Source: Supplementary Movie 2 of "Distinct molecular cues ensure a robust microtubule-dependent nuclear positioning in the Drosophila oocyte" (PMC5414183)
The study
The authors film living, dissected Drosophila egg chambers in culture to ask how the oocyte nucleus reaches its position. During stages 6 to 7 of oogenesis the nucleus normally moves from the posterior to the anterior side of the oocyte. They test the part played by microtubules, centrosomes and associated proteins, using drugs, laser ablation and RNAi.

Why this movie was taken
It is the drug test of microtubules. The egg chamber is cultured with colcemid (0.25 µg/ml in the methods), which depolymerises microtubules. EB1-GFP (green) labels microtubule plus ends; Asl-tdTomato (red) labels the centrosomes. The nucleus has no separate marker in the caption. Single panel, spinning disk confocal, ×40 objective. The printed clock runs from 0.00 to 148.50 min, about 1 min per frame on average. A scale bar is drawn but its length is not given. Anterior and posterior are not labelled in the frames.

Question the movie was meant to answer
When microtubules are depolymerised, what happens to the position of the oocyte nucleus over time?

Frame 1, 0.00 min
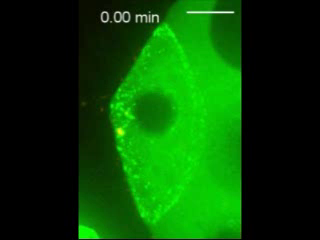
The oocyte is the lens-shaped germline cell, joined to sister nurse cells that share its EB1-GFP-rich cytoplasm; one shows part of a large, EB1-poor nucleus. The opposite, dim side is probably follicular epithelium, with little or no EB1-GFP, so I infer that this face of the oocyte is posterior and the nurse-cell face anterior. The oocyte nucleus is the round area that excludes EB1-GFP.

In normal stage 6 to 7 oocytes, the nucleus travels to the anterior side, and earlier work showed that this needs microtubules and that they mainly push from behind (PMC10814754). Colcemid binds tubulin and blocks polymerisation, so it tests whether the nucleus can move, or hold its place, without the network.

The drug has probably not yet acted fully. EB1, which binds growing plus ends, forms many puncta along the cortex and a dense cluster between the nucleus and posterior membrane. A still image cannot prove they are growing, though: in oocytes treated with colcemid, EB1-GFP also gathers at cortical sites that hold stable minus ends (PMC4943857). Asl marks a bright centrosomal focus at the posterior cortex, with a weaker possible one nearer the nucleus, the side where centrosomes normally cluster before migration. The nucleus lies fairly centrally, slightly toward the posterior. Other work places it near the centre, oscillating, until migration starts, so migration may be pending or just under way.

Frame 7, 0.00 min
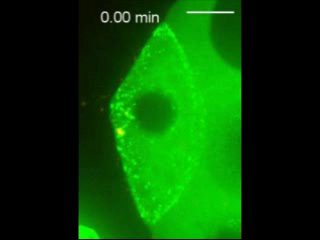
The oocyte shows no new behaviour here because no biological time has passed: the clock still reads 0.00 min, and the nucleus, the Asl focus at the posterior cortex and each EB1-GFP punctum are exactly where they were. EB1 comets on growing microtubule ends normally shift or turn over within seconds, so an unchanged pattern means the same opening image is being held, and should not be read as microtubules frozen by colcemid or a nucleus that has stalled.

This therefore remains the starting state for the drug test, with EB1-decorated plus ends still present along the cortex and crowded behind the nucleus. If colcemid takes effect, the puncta should thin out as EB1 loses growing ends to bind and disperses into the cytoplasm; the nucleus's position can then be judged against that loss.

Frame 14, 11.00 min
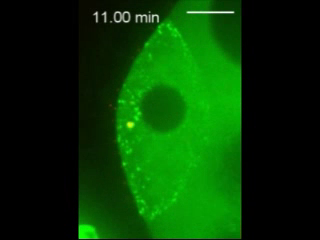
Colcemid now appears to be thinning the oocyte's population of growing microtubules: EB1 puncta become sparser along the posterior cortex and behind the nucleus, mostly between 5.5 and 11 min. Diffuse EB1-GFP also dims in the nurse cells, so bleaching or a focus shift may contribute, but the breakup of the dense cluster into separate puncta fits drug action. Puncta persist beside the nucleus's posterior face and at the lateral corners; these may be surviving growing ends, or EB1 held at stable microtubule stubs.

The nucleus sits nearer the nurse cells, but this is not clear migration. The posterior membrane has shifted most of the way with it and its kink has rounded out, leaving the gap behind the nucleus almost unchanged. Cell reshaping or drift could carry both, and the nucleus's larger outline suggests a changed optical section.

The main Asl focus has left the cortex and lies closer to the nucleus. Centrosomes may still be active there, or weakened cortical anchoring may have released them; these images cannot distinguish the two.

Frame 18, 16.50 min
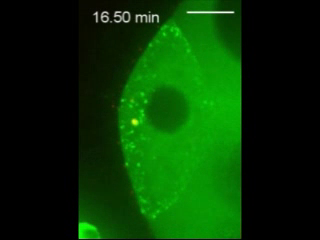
The oocyte keeps many EB1 puncta after another 5.5 min in colcemid, but apparently unevenly. They fade along parts of the nurse-cell-facing cortex, especially toward one lateral corner, yet remain common between the nucleus and posterior membrane. Their arrangement there has changed, consistent with some turnover, although puncta along the posterior cortex stay nearly in place. Microtubules near the centrosomes may be renewed faster or resist the drug better; a small focus change could also hide cortical puncta.

The nucleus lies further toward the nurse cells. The posterior membrane shifts the same way by a third to two thirds as much, so part of this is drift of the whole chamber. Its centre gains only about a twentieth of a nuclear diameter on that membrane, and the smaller outline adds to the visible gap. A little forward movement is possible, not established.

The main Asl focus stays between posterior cortex and nucleus, with a weaker one nearby, and EB1 still surrounds both, so any pushing from behind may be weakened rather than abolished.

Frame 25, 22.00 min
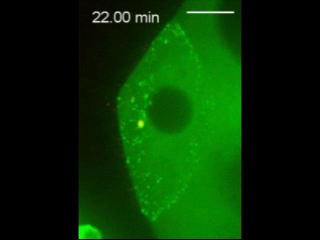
The oocyte nucleus advances slightly while colcemid is probably weakening the microtubules around it. Between 16.5 and 22 min its centre moves about a fourteenth of its diameter toward the nurse cells, although the posterior membrane beside it hardly moves. Its larger outline hides part of this gain in the gap behind it. One step this small could be pushing by remaining microtubules, the oscillation known before migration, reshaping of the oocyte or a changed optical section.

EB1 puncta behind the nucleus look smaller and dimmer, and the bright cluster at one lateral corner has thinned. Puncta are again visible along much of the nurse-cell-facing cortex, so the fading there at 16.5 min was probably at least partly a focus change, not selective loss by the drug.

The main centrosomal focus has moved closer to the nucleus, by roughly an eighth of a nuclear diameter, while the weaker Asl focus barely shifted. Remaining microtubules or motors may be moving it, or weaker tethering may let it drift. The posterior membrane has regained its kink, so the oocyte is still changing shape or focal plane.

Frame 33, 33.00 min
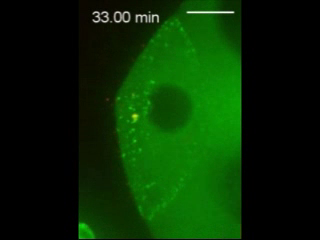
The oocyte has not lost its EB1 puncta after 33 min in colcemid, but they are increasingly patchy. Puncta persist along the nucleus's posterior face, around the centrosomes and at both lateral corners, while the central nurse-cell-facing cortex has largely lost them. Centrosome-linked microtubules may regrow or resist the drug better, although focus could account for some of the cortical loss.

The gap behind the nucleus widens by about a tenth of a nuclear diameter by 27.5 min, then gives part of that back. Most of this step is the posterior membrane bulging outward while the nucleus stays nearly in place. Taken from the start, however, the nuclear centre has gained nearly a quarter of a diameter on the posterior membrane, and by 27.5 min it had gained about as much on the line joining the lateral corners. Drift alone would not do that, so a modest forward displacement is likely, with reshaping or a new optical section as alternatives.

The main centrosomal focus now lies farther from the nucleus, reversing its approach at 22 min, so that step was probably not sustained directed movement. It has also changed from a compact spot to an Asl focus with an EB1-rich extension, perhaps because clustered centrosomes have shifted or rotated.

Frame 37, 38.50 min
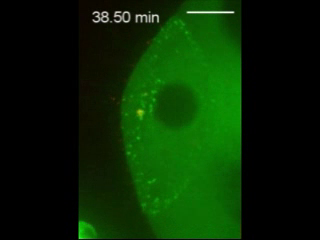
The oocyte is losing more EB1-marked microtubule ends at 38.5 min, though not evenly. Puncta have thinned between the centrosomes and the posterior membrane and along the nurse-cell-facing cortex near one lateral corner, while a row persists beside the nucleus's posterior face. Ends there may be renewed from centrosomes or the nuclear envelope, or belong to more drug-resistant microtubules; images 5.5 min apart cannot show whether they are still growing.

The nucleus has not migrated within the cell. It shifts toward the nurse cells by about a tenth of its diameter, but the posterior membrane and main Asl focus move almost equally, so the gap behind it is unchanged. The posterior membrane has rounded again and the lateral corners lie slightly closer together, so oocyte reshaping, drift or a new focal plane probably explains the shift.

The main centrosomal focus keeps its EB1-rich extension. The weaker Asl focus, if it is the same one, now lies nearer the nucleus, suggesting that centrosomes can still shift independently of it.

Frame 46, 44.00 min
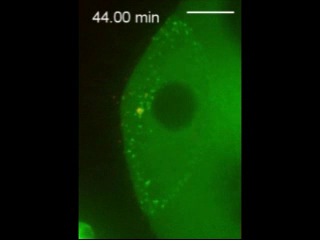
The oocyte nucleus makes no headway toward the nurse cells between 38.5 and 44 min. It sits about a fortieth to a twentieth of its diameter closer to the posterior, within the range that its slightly larger outline or a small focus change could produce, so I would not call this backward migration either.

EB1 puncta show no clear further loss. They are rearranged and somewhat fainter beside the nucleus's posterior face, but remain around the centrosomes, at both lateral corners and faintly along the nurse-cell-facing cortex. A few near the posterior cortex seem to hold almost the same positions over 5.5 min. If they are the same puncta, they may be stable microtubule stubs that hold EB1 (as in other colcemid-treated oocytes, PMC4943857) or EB1-GFP clusters, so surviving puncta do not by themselves show that the drug's effect is incomplete.

The main Asl focus keeps its place behind the nucleus, with its EB1-rich extension reduced. The weaker focus lies closer to the nuclear edge, largely because that edge has moved toward it.

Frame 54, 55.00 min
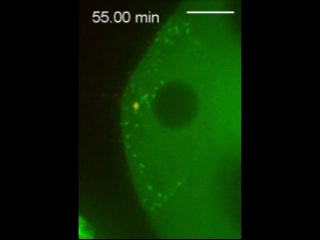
The oocyte nucleus still does not migrate measurably: the gap to the nearly stationary posterior membrane changes by only a few hundredths of its diameter. The main centrosomal focus, however, moves about a seventh of a nuclear diameter toward the posterior cortex and to one side, in the same direction over both 5.5 min steps. EB1 puncta along the posterior cortex slide the same way sideways by a similar distance, and a follicle-cell Asl spot does so by less, while the nucleus barely follows. The sideways part may therefore be the posterior face slipping or tilting past the nucleus. The part toward the cortex is not shared; remaining microtubules or motors may be pulling the focus, or a weakened link to the nucleus may be releasing it.

Colcemid probably continues to erode the network, since EB1 puncta are sparser behind the nucleus and toward one lateral corner. Those left include a short line between the weaker focus and the nucleus. Some puncta along the posterior cortex rearrange, but a bright one already present at 44 min can plausibly be followed through both steps as it slides with the cortex. At least some therefore look like lasting sites rather than growing ends.

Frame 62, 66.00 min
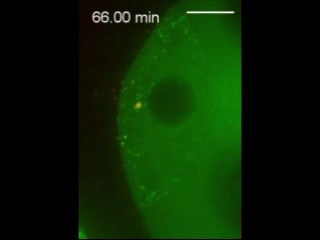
The oocyte is losing EB1 puncta right behind the nucleus, yet the nucleus does not migrate. The row along its posterior face and the short line leading from the weaker Asl focus survive to 60.5 min, then largely fade by 66 min. Puncta at the nurse-cell-facing cortex also dim, so colcemid is probably still eroding the network, although the nucleus's larger outline points to some change of focal plane. Two bright puncta on the posterior cortex stay, as longer-lived sites would.

The nucleus lies slightly toward the posterior, but the posterior membrane shifts the same way. The gap shrinks by only about a twentieth of a nuclear diameter, which the larger outline can explain.

The main Asl focus moves back and forth. By 60.5 min it shifts about a tenth of a nuclear diameter sideways toward the weaker focus, while the nucleus barely moves; by 66 min it has returned and ends closer to the nucleus. Its release toward the cortex was therefore not sustained. The weaker focus is no longer beside the nucleus; it may have joined the main cluster, which is now elongated, left focus, or become the faint Asl spot nearer the posterior cortex.

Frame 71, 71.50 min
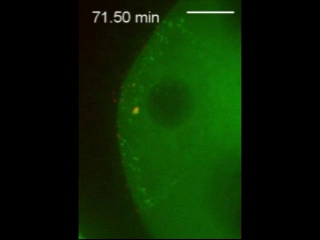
The oocyte nucleus still does not migrate as its microtubule population thins. Its small sideways and posterior shift is largely shared by nearby EB1 puncta and the faint Asl spot behind it, so this is mostly drift, and the gap to the posterior membrane is unchanged.

The main centrosomal focus does more than drift. It moves about a tenth of a nuclear diameter relative to the nucleus and that faint spot, sideways and slightly toward the posterior cortex, partly undoing its approach at 66 min. Such reversals fit loosely held centrosomes nudged by residual microtubules, motors or cytoplasmic movement better than sustained transport. The tiny Asl spots just outside the posterior membrane are probably follicle-cell centrosomes, which should not be counted as the oocyte's.

Colcemid probably continues its uneven erosion: the two brightest EB1 puncta near the posterior cortex fade, and the nurse-cell-facing row by one lateral corner thins, though the softer nuclear edge suggests some focus change. Puncta persist at both corners and along the posterior cortex.

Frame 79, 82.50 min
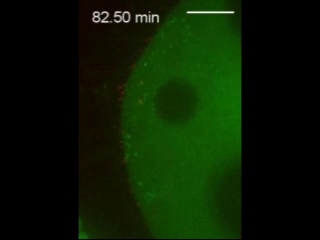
The oocyte nucleus still does not migrate, although the centrosomes behind it keep shifting. It lies nearer the nurse cells by about a tenth of its diameter, but the posterior membrane moves most of that distance too, and a smaller nuclear outline accounts for much of the wider gap.

The main centrosomal focus moves sideways by about a sixth of a nuclear diameter, almost entirely by 77 min, ending directly behind the nucleus. Between 77 and 82.5 min its Asl and EB1 signals both drop sharply. The faint Asl spot nearby persists, so bleaching is unlikely. The cluster has probably left the focal plane, though dispersal or loss of centrosomal material is possible.

EB1 puncta dim at the lateral corners and on the nurse-cell-facing side, but diffuse EB1-GFP drops by nearly a fifth in the nurse cells as well, in the single step to 77 min, so this dimming cannot be credited to colcemid alone. Small puncta again line the nucleus's posterior face. Their fading at 66 min was therefore not a permanent loss; some ends may still be renewed there, or have come back into focus.

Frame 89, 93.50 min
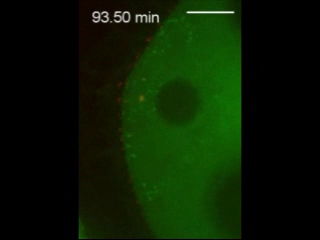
The oocyte nucleus still does not migrate clearly: it shifts about a twentieth of its diameter toward the nurse cells while the posterior membrane stays nearly still, so the gap behind it widens by about that much.

The main centrosomal focus regains both Asl and EB1 signal, partly by 88 min and more by 93.5 min. Its dimming at 82.5 min was therefore probably a temporary departure from focus, not loss or dispersal of centrosomal material. The focus and the weaker spot beside it move sideways together, by less than a tenth of a nuclear diameter relative to the nucleus, keeping their spacing. They may be linked, or carried by the same cytoplasmic movement.

EB1 shows no clear net loss. Puncta persist at both corners, while a bright one along the posterior cortex fades by 88 min. Three others there stay almost in place for 11 min, far longer than a growing-end comet would. If they are the same structures, they are probably anchored microtubule sites: in other colcemid-treated oocytes EB1-GFP gathers at cortical foci that hold stable minus ends (PMC4943857). EB1-GFP clusters are the alternative. Surviving puncta need not mean a network able to push.

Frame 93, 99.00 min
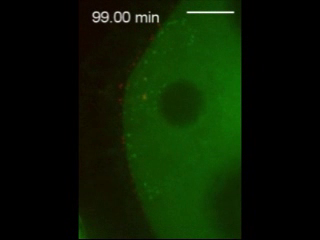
The oocyte nucleus is still not migrating clearly, even though some EB1 puncta remain behind it. It lies just under a tenth of its diameter nearer the nurse cells, and the adjacent posterior membrane shifts a bit under half that distance the same way. The gap grows by only about a twentieth of a diameter, a step no larger than earlier fluctuations, though it is in the same direction as the one before. The cortex to one side moves less, so slight reshaping or rotation of the oocyte may contribute.

The main centrosomal focus is carried the same way as the nucleus but also slips slightly sideways relative to it, and its Asl and EB1 signals weaken a little, probably with depth. Faint EB1 puncta lie between it and the nucleus, consistent with limited microtubule renewal there.

The three cortical EB1 puncta remain nearly in place, now for 16.5 min, strengthening the case for anchored or drug-resistant sites, or EB1-GFP clusters, over freely growing ends. Both corners keep their puncta, so EB1 shows no clear further loss.

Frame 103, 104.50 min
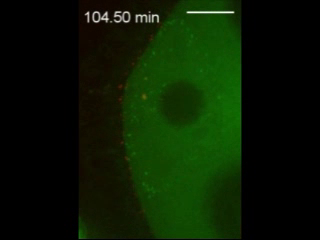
The oocyte nucleus is still held in place without migrating: its outline and the main Asl focus behind it are almost exactly where they were at 99 min. The gap to the posterior membrane changes by no more than a few hundredths of a nuclear diameter, so the centrosomes' earlier wandering has paused for this step as well.

The EB1-marked sites do change. The row between the main focus and the nucleus becomes sparser, and the short line along the cortex at one lateral corner breaks into fainter puncta, while puncta at the opposite corner rearrange without clear loss. Two isolated puncta appear on the nurse-cell side of the nucleus, perhaps short residual microtubules or EB1-GFP clusters drifting into focus. This looks like redistribution with limited renewal rather than recovery of the network.

Of the three long-lived cortical puncta, one keeps its place for 22 min, whereas the other two shift slightly and dim, so only the first still fits a firmly anchored site.

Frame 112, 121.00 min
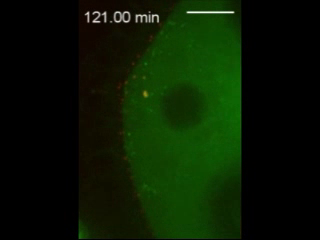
The oocyte nucleus still does not migrate after two hours in colcemid. The extra gap behind it is only about a twentieth of a nuclear diameter, and its slightly smaller outline explains much of that. It does slip sideways by a similar amount, mostly by 115.5 min, while the main centrosomal focus moves the opposite way, so the two separate by roughly an eighth of a diameter. The posterior cortex hardly follows, suggesting that nucleus and centrosomes are only loosely coupled.

The focus brightens in both Asl and EB1 by 115.5 min and now looks like two touching parts, while another Asl spot appears near the weaker one. Clustered centrosomes coming into focus is likelier than sudden recruitment.

EB1 puncta fade at both lateral corners and on the nurse-cell side, consistent with continued drug action, although a short line persists between centrosomes and nucleus. One cortical punctum has now held its place for 38.5 min, strengthening the case for an anchored site rather than a growing end.

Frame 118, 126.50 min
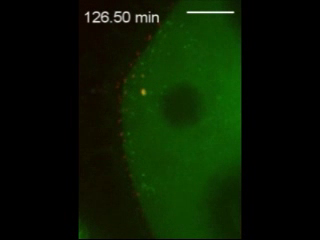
The oocyte nucleus still does not migrate. It stays almost in place while its posterior membrane bulges very slightly outward, so the gap behind it widens by only a few hundredths of a nuclear diameter, partly because its outline is smaller.

The main centrosomal focus moves about a twentieth of a diameter sideways and toward the posterior cortex, extending its separation from the nucleus. The two weaker Asl spots beside it shift similarly, roughly keeping their spacing. This favours shared cytoplasmic or cortical movement over independent transport of the main focus, though a physical link among them is possible.

EB1 sites change without clear net loss. The short line between centrosomes and nucleus fades, and a bright punctum near the weaker spots dims and shifts. Others brighten or appear near both lateral corners. Limited microtubule turnover probably continues, although sharper follicle-cell Asl spots suggest some focus change. An isolated posterior cortical punctum keeps its place but weakens, so even persistent sites are not unchanging.

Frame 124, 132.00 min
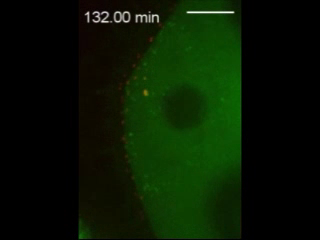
The oocyte nucleus remains unmigrated at 132 min. It shifts toward the nurse cells by only about a twentieth of its diameter, and the posterior membrane, centrosomes and follicle-cell Asl spots all shift in much the same direction. Drift of the chamber therefore explains the step, and the gap behind the nucleus is essentially unchanged.

The main Asl focus also keeps nearly the same distance from the nucleus, so the separation I noted at 126.5 min has not continued. It loses more EB1 than Asl signal, probably because fewer growing ends surround the clustered centrosomes, although a small focus change is possible. The two weaker Asl spots lie slightly closer to it, which argues against a rigid link.

EB1 puncta remain sparse behind the nucleus. One at a lateral corner fades, while one on the nurse-cell side brightens. The isolated posterior cortical punctum moves with the membrane and brightens again, supporting attachment to the cortex; its earlier weakening was not a lasting loss.

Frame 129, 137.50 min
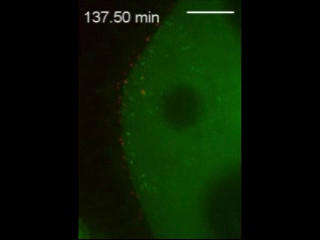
The oocyte nucleus remains unmigrated at 137.5 min. It moves back toward the posterior by about a fifteenth of its diameter, but the posterior membrane, main Asl focus and follicle-cell Asl spots all shift by nearly the same amount. The chamber has therefore drifted back, undoing the step at 132 min, and the gap behind the nucleus is unchanged apart from the effect of a slightly smaller outline.

The main centrosomal focus dims in both Asl and EB1, and the weaker spot nearer the cortex fades, while the other weak spot persists at the same spacing. As with the dimming at 82.5 min, a change in depth is likelier than loss of centrosomal material.

EB1 puncta appear on the lateral side of the nucleus and farther along the posterior cortex, while the nurse-cell-side one dims. Some residual microtubules probably still turn over, or come into focus, without restoring a dense network behind the nucleus. The persistent cortical punctum again follows the membrane, strengthening the case for attachment.

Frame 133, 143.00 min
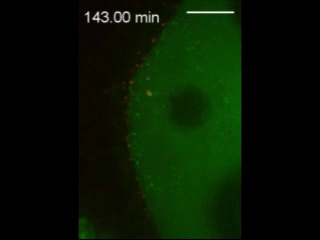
The oocyte nucleus still does not migrate at 143 min. It shifts toward the nurse cells by about a sixth of its diameter, one of the larger steps so far, but the posterior membrane, follicle-cell Asl spots and main centrosomal focus move nearly as far, and the neighbouring nurse-cell nucleus shifts the same way. The whole chamber has drifted, so the gap behind the oocyte nucleus widens by only a few hundredths of a diameter.

The main centrosomal focus regains both Asl and EB1 signal and looks elongated again, while its weaker neighbour keeps its spacing. This supports a depth change behind the dimming at 137.5 min, rather than loss of centrosomal material.

EB1 puncta along the posterior cortex are carried with the membrane, as attached sites would be, though one dims and another brightens. Those lateral to the nucleus fade. Residual microtubule ends probably still turn over, but without rebuilding the dense population seen behind the nucleus at the start.

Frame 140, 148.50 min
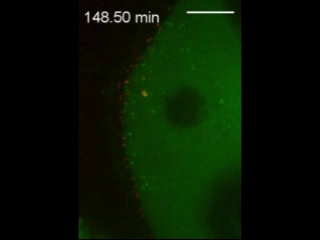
The oocyte nucleus ends the movie short of an anterior corner. In this last step it shifts toward the posterior by about a ninth of its diameter, but the posterior membrane, centrosomal focus and follicle-cell Asl spots move similarly. The chamber has drifted back, and the gap behind the nucleus is essentially unchanged. The nuclear outline is smaller than at mid-movie and has become angular, so the envelope may be deforming or the section may be off its equator.

The main centrosomal focus looks brighter and more compact at the same spacing from its weaker neighbour, probably through rotation or depth. It now lies nearly half a nuclear diameter from the nuclear edge. Posterior cortical EB1 puncta again travel with the membrane, as attached sites would. A few puncta sharpen behind the nucleus and on its nurse-cell side, without rebuilding the dense network.

After 148.5 min the nucleus is still mid-oocyte rather than at an anterior corner, its usual destination. Its small gains do add up: its centre lies a little over a third of a diameter farther from the posterior membrane than at the start, most of it gained in the first half hour. This fits a microtubule requirement for completing migration, with pushing from behind known from other work, but this movie has no untreated control and cannot show how complete depolymerisation was.

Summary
In normal stage 6 to 7 oocytes, the nucleus moves from a near-central position to an anterior corner, mainly pushed by microtubules growing behind it, some from centrosomes (PMC10814754). Here colcemid should starve them of tubulin.

At 0 min, EB1-GFP marks dense puncta along the cortex and behind the nucleus. The dense cluster behind the nucleus breaks up by 11 min and is sparse by 55 min, and the nurse-cell-facing puncta are mostly gone by 71.5 min. Posterior cortical puncta hold out longest, and none of these regions clears completely. EB1-GFP dims to about 40% in the nurse cells too, so bleaching and focus exaggerate the loss.

The nucleus does not simply stay put. Its centre moves away from the posterior membrane by nearly a quarter of a diameter within 27.5 to 33 min, gains little more to 71.5 min, creeps on to about 121 min, then nearly stops, for a total a little over a third of a diameter. The main centrosomal focus leaves the posterior cortex early, comes closest to the nucleus at 22 min, and ends nearly half a diameter from it.

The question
In colcemid the nucleus makes only a small displacement away from the posterior and does not visibly reach an anterior corner. The early part is probably real, since it also shows against the lateral corners. Residual pushing before the drug acted fully, the oscillation described before migration, or reshaping could cause it. One nurse-cell nucleus fades from the section while another enters, so the view tilts or changes depth slowly, and small shifts need caution.

The movie answers partly. It fits a microtubule requirement, and other work reports that depolymerisation abolishes migration, which normally takes about two hours (PMC10814754). But the timing of this oocyte is unknown: in the paper's Supplementary Movie 10 (no drug stated) the nucleus stays near the midline until about 3 h and reaches one side by about 4 h, so 148.5 min without arrival is not decisive alone. The anterior membrane becomes too faint to locate, there is no matched control or washout, the movie cannot show pushing or pulling, and I infer anterior and posterior from the neighbouring tissues.

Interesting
The main Asl focus passes from one side of the nucleus to the other, by about two-thirds of a nuclear diameter at 121 min and three-quarters at 148.5 min. Nearly half of this is shared by follicle-cell Asl spots, so the posterior face slips or the view tilts; the rest is the centrosomes' own movement. In most of the paper's other oocytes the cluster stays close to the nucleus (Supplementary Movie 13). Loose coupling once microtubules thin would explain the difference; 3D tracking with a nuclear-envelope marker, with and without drug, would test it.

The centrosomes stay clustered to 148.5 min although EB1 puncta thin. Cohesion may need few microtubules, or a resistant remnant may suffice. I am moderately confident; complete depolymerisation by cold plus colcemid, with tubulin labelled, would separate these.

An EB1 punctum on the posterior cortex persists from about 77 to 148.5 min, moving with the membrane, and others may be followed earlier as they slide with the cortex. This matches the cortical foci where EB1-GFP gathers in colcemid, holding stable minus ends capped by Patronin (PMC4943857), and the EB1-GFP puncta in the paper's Supplementary Movie 17, which stay put for about a minute before the drug is inactivated. Many surviving puncta may therefore be such sites rather than growing ends. Identity across frames is likely but unproven; faster imaging, photobleaching recovery and Patronin co-labelling would settle it.

